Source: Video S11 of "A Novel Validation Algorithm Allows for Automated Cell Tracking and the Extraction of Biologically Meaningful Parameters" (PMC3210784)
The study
The authors develop software to follow individual unlabelled cells through time-lapse recordings of cell cultures, with a step that checks the tracking for errors, and use it to measure cell behaviour.

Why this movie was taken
It is position 7 of 10 filmed in one dish, to compare fields of the same culture (data set C). The cells are adult stem cells from the exocrine pancreas of the rat, passage 31, untreated, grown on polystyrene in medium with 10% serum at 37 °C and 5% CO2. Single greyscale panel, 4x phase-contrast objective; the exact contrast mode for this set is not stated. There is no dye or marker: brightness is optical contrast and can rise where a cell is thicker. The 428 frames belong to an observation of about three days; the frame interval for this set is not stated (other sets: 10 or 15 min). No clock or scale bar; raw images had 1.6 µm pixels, but the movie is resized.

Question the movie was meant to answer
How do the cells in this field behave over time, and how does this field compare with others in the same dish?

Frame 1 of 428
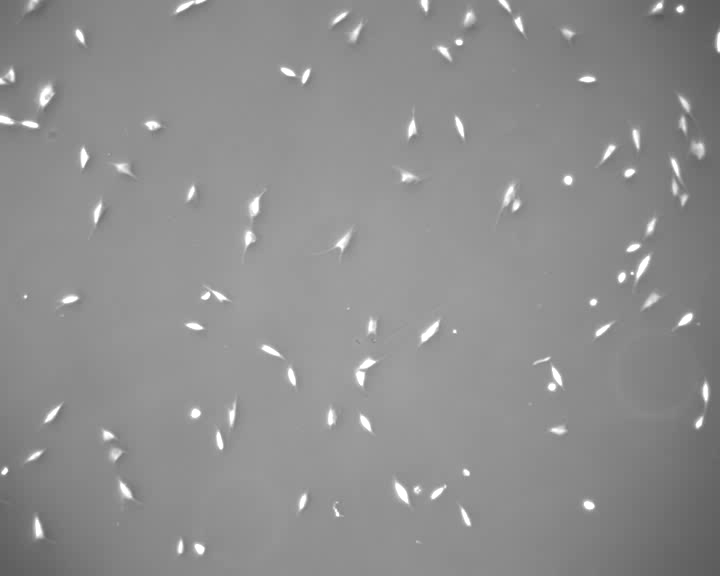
These are adherent stem cells from rat exocrine pancreas, a mesenchymal-like population that in culture crawls as single cells, divides and gradually fills the plastic. Each cell grips serum proteins adsorbed to the polystyrene through integrin adhesions. In cells of this kind, actin polymerisation pushes the front out while myosin contraction pulls the rear along, and serum growth factors drive both migration and the cell cycle. With no drug or marker, the movie probes baseline behaviour: how fast cells move, how often they divide or die, and whether this field matches its neighbours in the dish.

The culture starts sparse, with roughly 80 to 90 cells and wide bare plastic between them, so most can move and divide with little contact. Most have already attached and polarised into spindles, several trailing a thin process that is probably a retracting tail; a few are flatter and multipolar, and look dimmer because they are thinner. A minority are compact, round and bright: they could be in mitosis, poorly spread or dying, which one frame cannot separate. Several close pairs may be recent sisters or chance neighbours. Cells are unevenly seeded, with a loose file in the close-up, so local density may matter later.

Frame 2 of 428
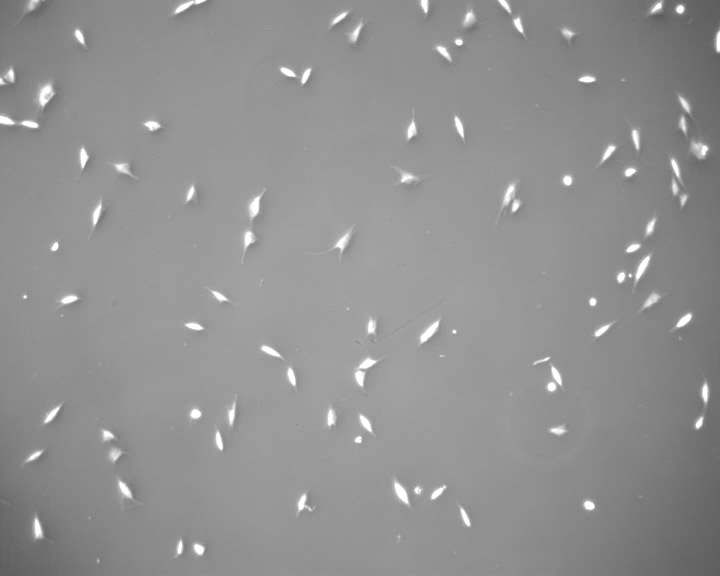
Over one frame interval the attached cells barely move: spindles keep their positions, axes and processes to within about a cell width. This fits mesenchymal crawling, where adhesions must turn over before the body advances, so net migration will show only over many frames.

The compact bright objects now separate into two groups. Several stay put, such as the round cell beside the two spindles in the close-up, so they are probably held to the plastic, though mitosis, poor spreading and death remain possible. Others vanish or appear far from any earlier cell: the one touching a spindle is gone, and another lies alone on bare plastic. Such jumps are too large for crawling, so these are probably unattached or dead cells carried by medium, and the first count slightly overstates the adherent population. In the crowded file, one broad, pale cell turns brighter and lobed, possibly by blebbing or rounding; its fate is undecided.

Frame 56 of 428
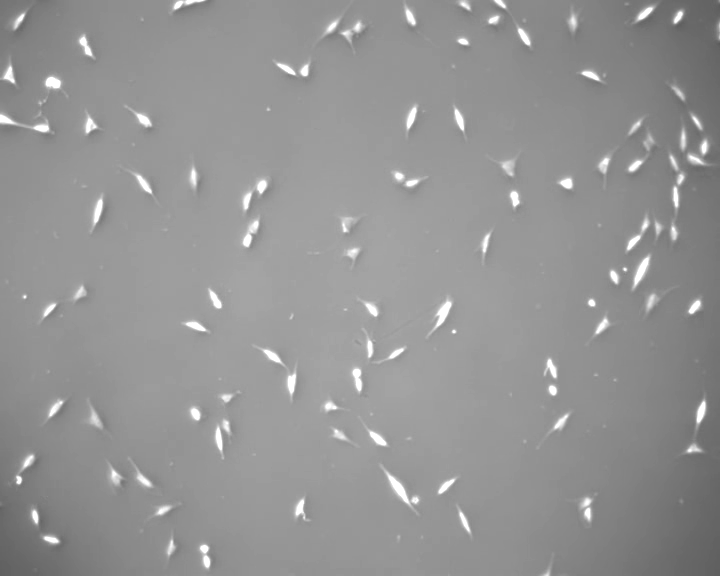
The culture is now proliferating, so adhesion to the plastic and serum support the cell cycle. The branched cell mid-field rounds into a compact bright ball, then appears as two sisters that flatten and part. Two cells in the crowded file follow the same round-then-pair sequence. At mitotic entry such cells normally dismantle most adhesions and stiffen their actin cortex, then daughters respread. Attached cells rise from 80 to 90 to roughly 105, though entry from outside may contribute.

Migration is uneven: one member of the cluster beside the crowded file separates clearly, while several spindles hardly advance over about nine hours, if the frames span three days evenly.

The broad, lobed cell noted earlier respreads, then brightens and rounds; two cells later lie there, suggesting division rather than death. Several stationary round cells persist far too long for ordinary mitosis; one becomes angular, probably a slow spreader. At the upper left, a broad cell has rounded, leaving thin strands, either entering mitosis or detaching.

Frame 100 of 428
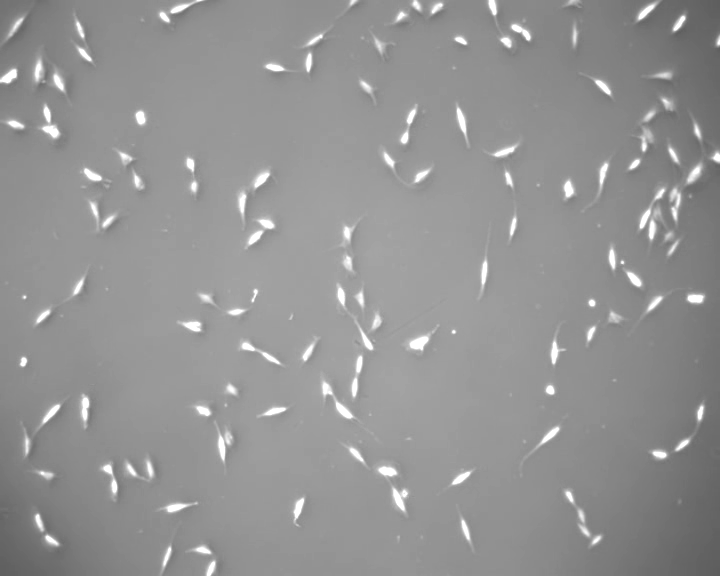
Proliferation now drives most of the field's change: attached cells rise from about 105 to roughly 130. If the movie spans three days evenly, that is about seven hours and a doubling time near one day, although edge traffic makes this rough.

Neighbours often divide nearly together. Two touching spindles left of mid-field round up together and become four cells, and pairs near the lower-left and lower-right edges do likewise. They are probably sisters that inherited similar cell-cycle states, though shared local conditions could contribute. The rounded upper-left cell proves mitotic, yielding two respread daughters.

Below the crowded file, one cell rounds, splits and flattens within about 20 frames. Daughters of the cell beneath the multipolar cell re-polarise into spindles and stay in a line, so division builds local chains faster than migration disperses them. Two long-persisting round cells neither divide nor spread, so they are probably arrested or dead but attached. The angular slow spreader rounds again, its fate unresolved.

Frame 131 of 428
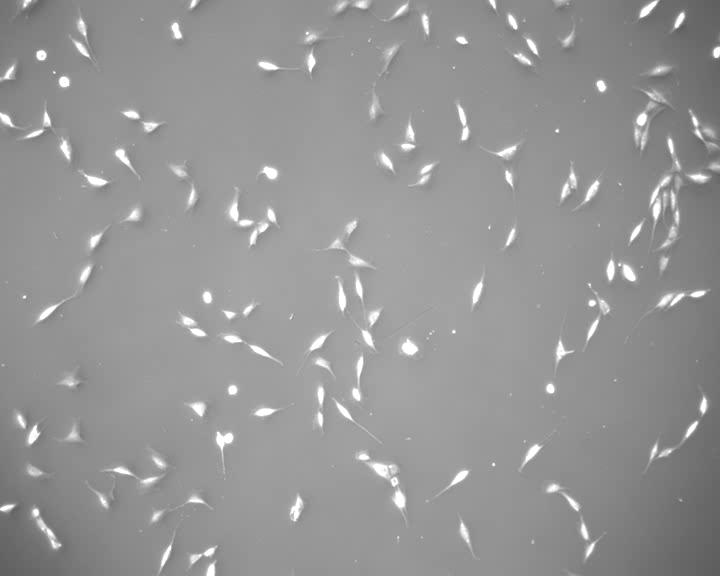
The population keeps cycling unsynchronised overall, with attached cells now near 160. The field has not quite doubled since the start, which still fits a doubling time close to a day if frames are about ten minutes apart, again ignoring edge traffic.

The lone spindle right of upper midfield rounds, then becomes two cells end to end along its former axis within about 15 frames. The mother's shape, perhaps through retained retraction fibres and cortical cues, could have oriented its mitotic spindle. Two neighbouring upper-left spindles are now both round, supporting local synchrony, although neither has visibly divided. A right-hand spindle also rounds within about five frames, as expected at mitotic entry.

The angular slow spreader beside the spindles proves able to divide: after its last rounding it flattens into two lobes by about 109 and two separate cells by 131. It was therefore a living cell that took most of the first day to attach and cycle. In contrast, the large branched cell right of the central chain withdraws its process and stays rounded for over 15 frames: delayed mitosis or detachment remains possible. The two long-persisting round cells remain unchanged.

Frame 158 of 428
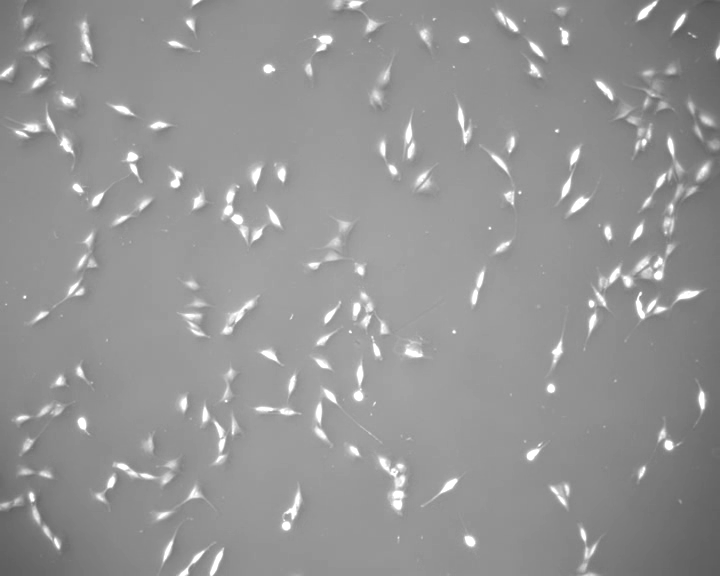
The population now grows faster than the earlier near-daily doubling: attached cells reach roughly 210, up by about a third within 27 frames. The isolated spindle right of centre rounds around frame 144 and is two end-to-end cells by 149. This repeat of the mother's axis supports, without proving, guidance by retained adhesions or cortical memory. The branched cell above it is round by 135, and its products have respread by 149, so rounding is brief and respreading slower.

The two round upper-left cells were mitotic: flattened cells replace both, confirming local synchrony. At the lower end of the crowded file, several cells round near frame 140, then a broader cluster spreads toward the neighbouring pair. Division and respreading together probably close this gap. A compact, rod-like body with a thin tail enters there from the right edge at 148 and reaches the file's lower cells within a few frames, turning as it goes. It moves far faster than the spindles crawl, so it is probably a weakly adherent, amoeboid-like cell, although drift is possible.

The large cell beside the central chain stayed rounded for about 35 frames and has now spread again as one cell. Detachment looks less likely; failed division or non-mitotic rounding remains possible. The two long-lived round cells are unchanged.

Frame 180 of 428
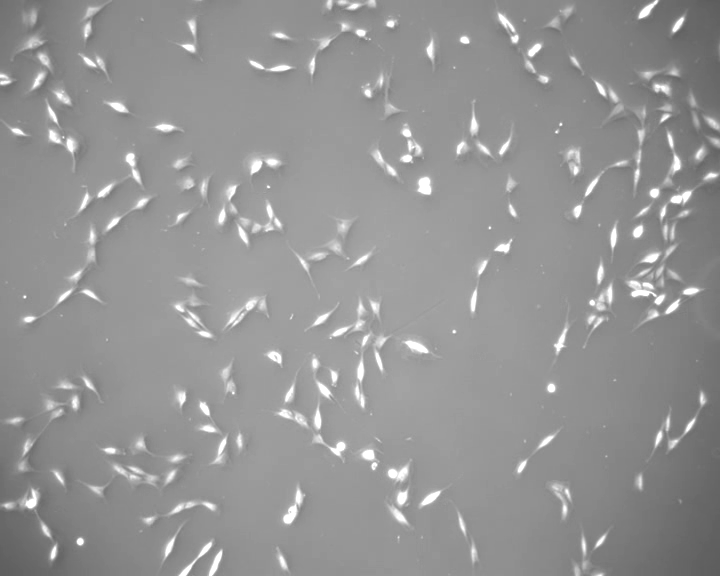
The population is still cycling, with attached cells roughly 250, and division repeatedly lays daughters along the mother's axis. The round cell near the bottom edge, still tethered by a strand, becomes two end-to-end cells along that line. The right-hand spindle that rounds by frame 162, trailing a thin fibre, yields an aligned pair by about 169. These repeats show that the interphase axis survives rounding, but not how: retraction fibres could hold it, or the cortex itself could keep the pattern, as reported in other cultured cells [PMC7521479].

Just above that spindle, and in the same few frames, an end-to-end pair becomes a bright, two-lobed mass, then a broad cluster. These are probably sisters rounding together, but their progeny cannot be counted. A pale cell to their left is still spread at 165, round at 169 and a pair by 173, a mitosis of only a few frames.

Cells at the upper end of the crowded file extend downward, and one reaches the new pair, so migration now helps bridge gaps. Fresh rounding within the file shows crowding has not stopped entry into probable mitosis. The bright rod-like body keeps turning over the cells at the file's lower end. The two long-lived round cells remain inert.

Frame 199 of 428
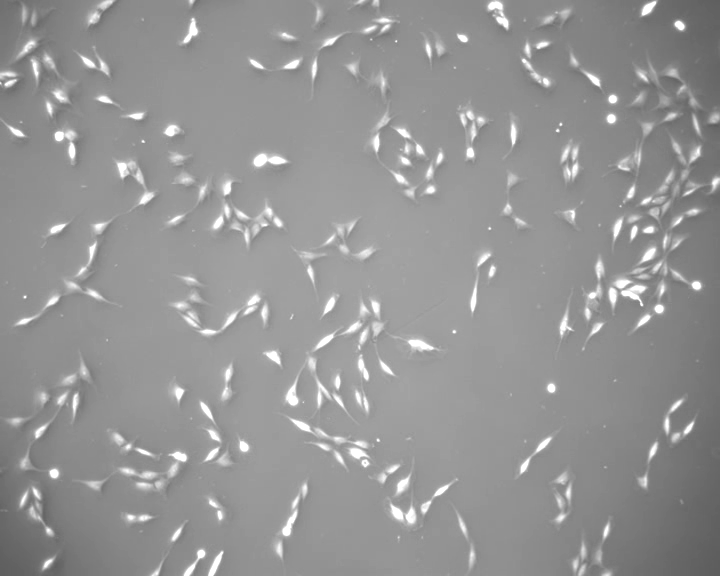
The culture is still cycling, with attached cells now roughly 275, and closely spaced divisions are turning small groups into clusters. The two-lobed mass below the upper-middle cells respreads as part of a loose ring, while round cells in the central chain give way to flattened, elongated ones.

Local synchrony is imperfect. One upper-left spindle is round by frame 184 and an aligned pair by 189, whereas its neighbour rounds only around 193. Axis guidance is not universal either: a round cell in the crowded file yields daughters lying side by side, perhaps because neighbours limit respreading.

Migration also loosens chains. Left of the file, one cell draws away from its partner until their long, thin link is gone by 196, probably because traction outlasted the contact.

Two spindles at the file's lower end round between 196 and 199, probably entering mitosis. Beside them the bright tailed body folds, stretches and shifts over its neighbours without dividing, which suits a living, weakly attached cell better than a dying one. The isolated round cell right of centre remains inert.

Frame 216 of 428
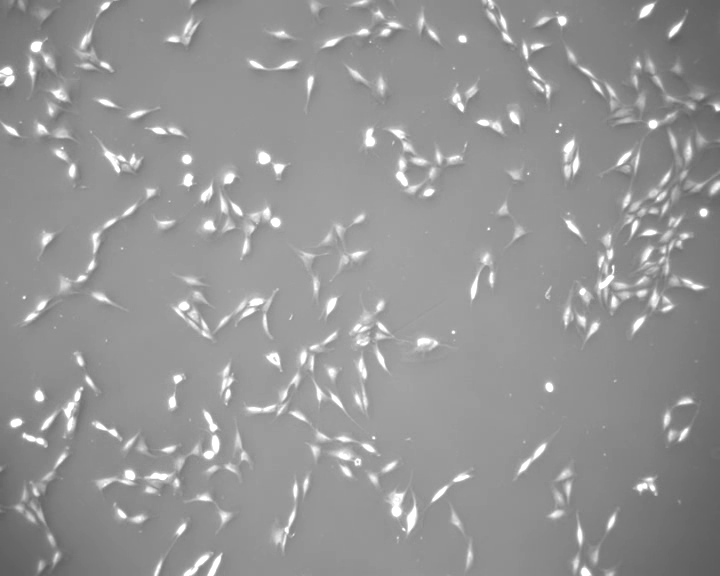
The culture keeps proliferating, with attached cells now roughly 325, and division is linking groups that had been separate. The two round cells between the upper-right spindles and the crowded file prove mitotic: one is dumbbell-shaped by frame 202 and the other by 205. Their products flatten into a line that reaches the file by 207, so respreading closes the gap with little migration.

The two rounded spindles at the file's lower end also give way to elongated cells by 205–207, supporting mitosis. The bright body beside them unfolds and slides along the file's left edge by 217, so it is probably alive and moving by weak contacts with other cells.

Local synchrony recurs in a pair of flat upper-left neighbours, both round by 216. At lower right, an end-to-end pair gathers into a lobed cluster that is still poorly spread after about 10 frames, so joint division with slow respreading, or blebbing, remains possible.

Contacts stay reversible: a thin link between the ring and the trio beside it breaks between 210 and 213. The isolated round cell remains inert.

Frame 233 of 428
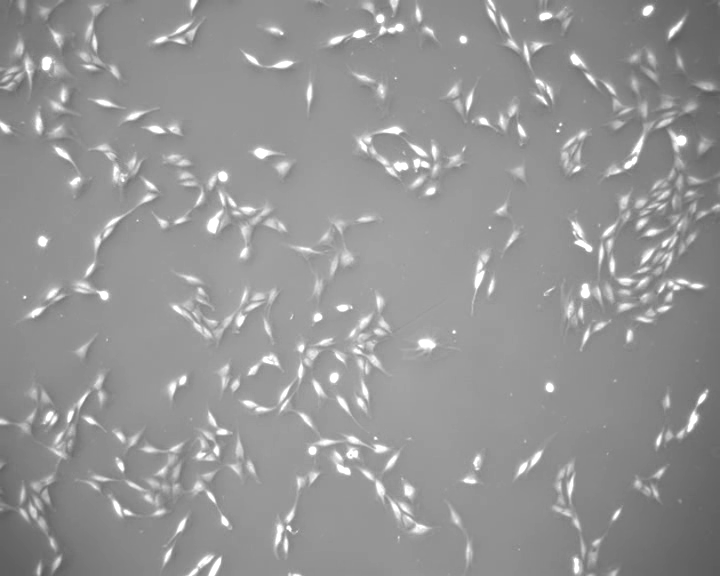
The culture is still cycling, with attached cells now roughly 385, and whole small groups pass through mitosis together. The tight group of spindles left of the crowded file gathers into a bright, lobed mass at 217–222, then respreads by 225 as a patch of about six flatter cells. This is probably a clone with inherited cycle timing. In the lower-midfield group three cells are round together at 218–219, and their products flatten into a chain by 230. The two round upper-left neighbours give way to several flattened cells, confirming their mitoses.

The lower-right lobed cluster has now spread into three or four separate, pointed cells where two had been, so that pair probably divided together and its daughters were slow to re-adhere. The bright body beside the crowded file moves stepwise out to a nearby spindle, as a living, poorly spread migrating cell would, though passive dragging remains possible.

Within the file, elongated cells increasingly lie parallel, probably because neighbours constrain their spreading. The isolated round cell right of centre remains inert.

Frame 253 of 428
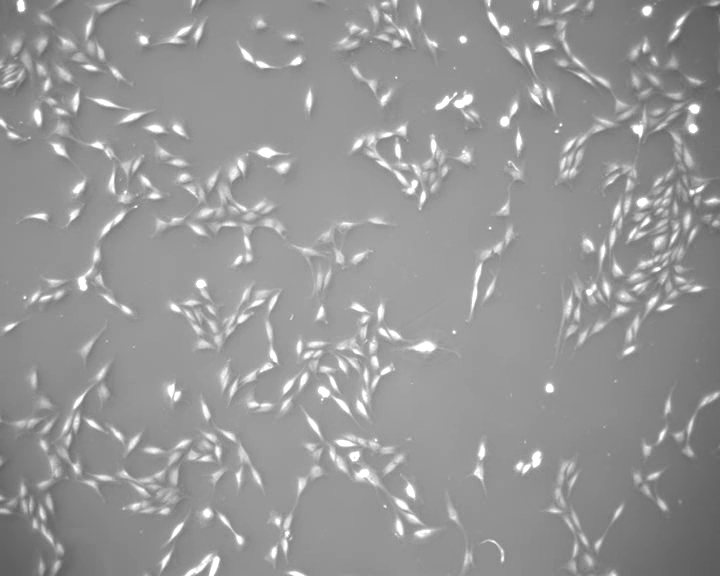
The culture is still proliferating, with attached cells now roughly 465. In the crowded file several cells round at 243–246 and flatten as others round by 250, so tight packing still shows no clear contact inhibition of division. Bright cells in the upper-middle group have flattened into a broader patch. At lower right, an aligned pair rounds together by 250 and has several lobes by 253, probably sisters dividing in step.

The elongated, bright body beside the file leaves its spindle around 241 and crosses bare plastic toward the next group, covering about five of its own lengths in five frames, tail trailing, and turning on the way. Attached spindles shift only a fraction of a cell length in that time. This argues against dragging by that spindle and favours a living, weakly adherent, amoeboid-like cell, although drift remains possible. A smaller curved body moves along nearby spindles; it may be a motile fragment.

The ring opens into a V as its cells divide and respread. The large radiating cell right of the central cluster, still single since its long rounding, merely draws in and re-elongates. The isolated round cell remains inert.

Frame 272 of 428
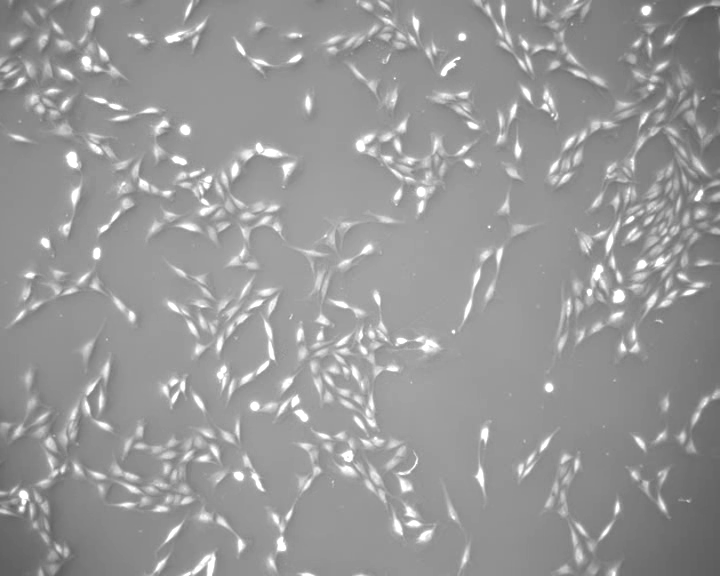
The culture keeps cycling, with attached cells now roughly 530. The aligned pair at lower right is confirmed as dividing in step: its bright lobes elongate by 256 into about four parallel spindles. At the right arm of the V, a spread cell is round by 263, lobed by 266 and apparently two cells by 269. The crowded file still produces round cells that respread, so packing has not stopped division.

Rounding also interrupts chains. In the left-hand chain, one cell is now compact with a gap above it, probably because mitotic entry withdrew its adhesions.

The elongated bright body leaves the newly spread upper-middle cells by 263 and keeps changing orientation on bare plastic, strengthening the case for a living, weakly adherent cell. A thin, hook-shaped body travels from the lower edge to the lower-midfield group, several cell lengths in about 10 frames. It turns over but keeps the same curve throughout, so a drifting fibre or fragment is at least as likely as a motile cell. The isolated round cell is still inert.

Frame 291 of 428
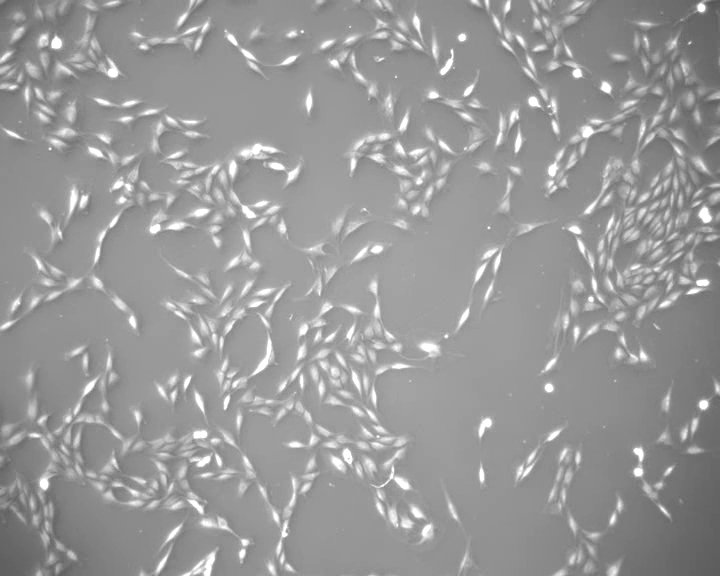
The culture keeps dividing, with attached cells now roughly 620. Along the arm reaching left from the crowded file, cells enter probable mitosis in succession: different cells are round at 278, 285 and 288–291, with bright paired lobes already flattening between. This staggered timing suggests related but drifting cycles rather than one shared trigger.

Left of the arm, a spread cell rounds by 278 and forms an end-to-end pair by 281, but the daughters lie side by side by 285. Respreading can therefore override the division axis. The cell at the right tip of the C-shaped chain also rounds and yields two elongated cells.

In the left-hand chain, the compact cell has respread and its gap has closed, so that break was temporary. At lower left, a bright rounded group flattens into loops around bare plastic, probably held open by tension along linked cells. The file packs into more parallel rows. The bright body reorients but travels little, and the isolated round cell remains inert.

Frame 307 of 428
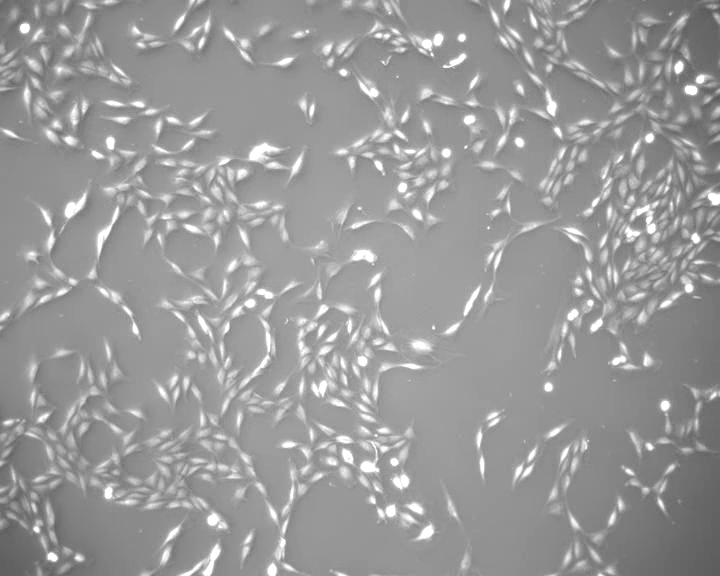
The culture keeps cycling, with attached cells now roughly 690, and the dense interior of the crowded file enters a burst of probable mitosis. Only a few cells there are round at 302, but several round by 304, and bright paired lobes appear by 307. Packing has therefore still not imposed clear contact inhibition; relatedness could explain the clustered timing. Several cells in the lower-midfield group also round nearly together.

The lone spindle on bare plastic left of the upper-middle cells rounds by 294, divides across its former long axis by 296 and leaves two daughters lying side by side. With no neighbours nearby, this shows that crowding is not needed to override the mother's axis, so my earlier axis-guidance idea is only a tendency.

Where the bridging chain meets the file, a compact cell gives way to elongated cells, and contact becomes continuous. The rounded cells along the upper arm also respread, broadening it into aligned rows. The bright body mainly reorients, and the isolated round cell remains inert.

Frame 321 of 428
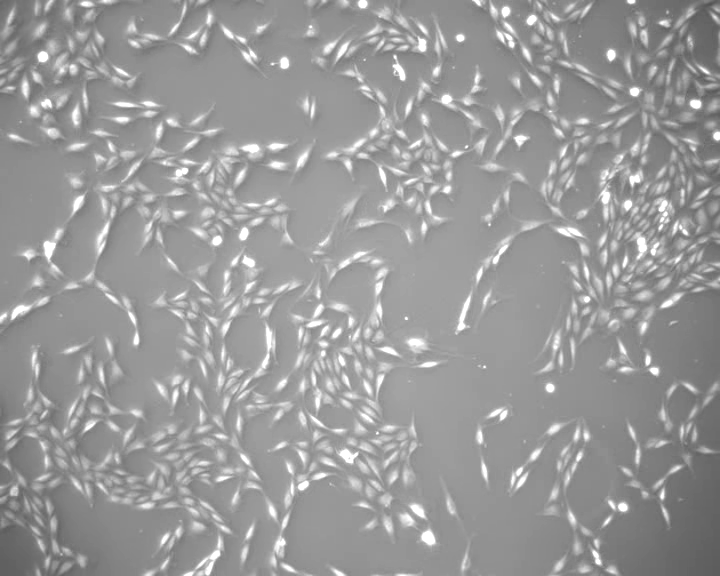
The culture keeps proliferating, with attached cells now roughly 770, and the crowded file passes through two bursts of rounding. The first resolves by 312 into flat, aligned cells, supporting mitosis. A second begins at the upper-left margin at 314–316 and involves many interior cells by 319–321. Different subclones reaching mitosis at different times could explain this; a travelling signal is possible but unproven. Some small bright lobes at that margin could be respreading daughters or blebbing cells.

The lower-midfield and upper-middle groups also flatten after rounding, with few round cells left by 321, so division again comes in local bouts.

One lone round cell left of the file turns angular by 314 and puts out points, without clear daughters: slow re-adhesion looks likelier than mitosis. The bright body resumes travel at 307–312, touching cells of the upper-middle group and then crossing about three of its own lengths of bare plastic before it stops and only turns, as a weakly adherent motile cell might. The divided lone pair hardly moves, and the isolated round cell stays inert.

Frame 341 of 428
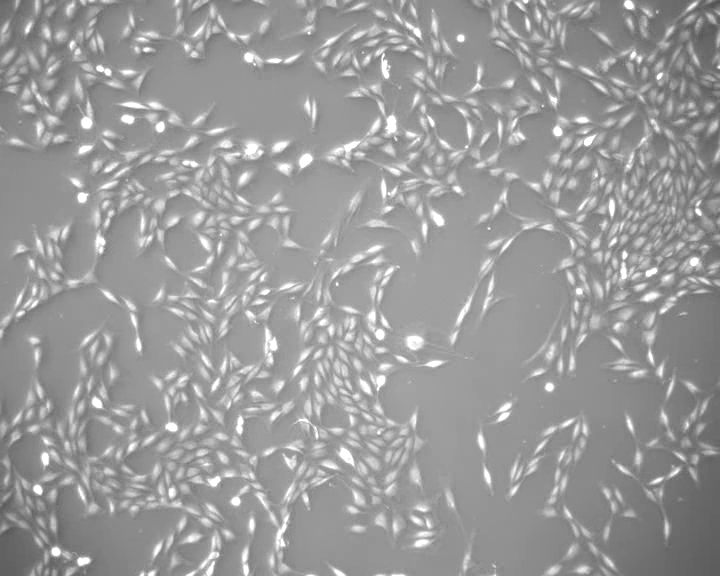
The culture keeps proliferating, with attached cells now roughly 930, and successive patches of the crowded file go through mitosis rather than the whole file at once. The interior burst fades by 328–331 into narrow, tightly packed, aligned cells. Rounding then moves to the file's lower part: about ten cells are round at 334, and by 338 most have given way to small paired or flattened cells. A few more round near its upper edge at 338. This abrupt timing fits subclones with inherited cycle phase; a shared local signal remains possible, and among so many cells some coincidence is expected. Packing still does not block division, but daughters have less room to spread.

At the lower-midfield group's tip, three cells are round at 324–326 and flatten by 331–341, another local bout. Division and respreading also nearly bridge the upper-left and upper-middle groups.

The angular cell left of the file flattens further without visible daughters, supporting slow re-adhesion. The large cell right of the central cluster, which rounded and respread undivided on the second day, draws in and becomes more compact again; a second attempt at mitosis or loosening adhesion is possible. The bright body mainly reorients; the isolated round cell stays inert.

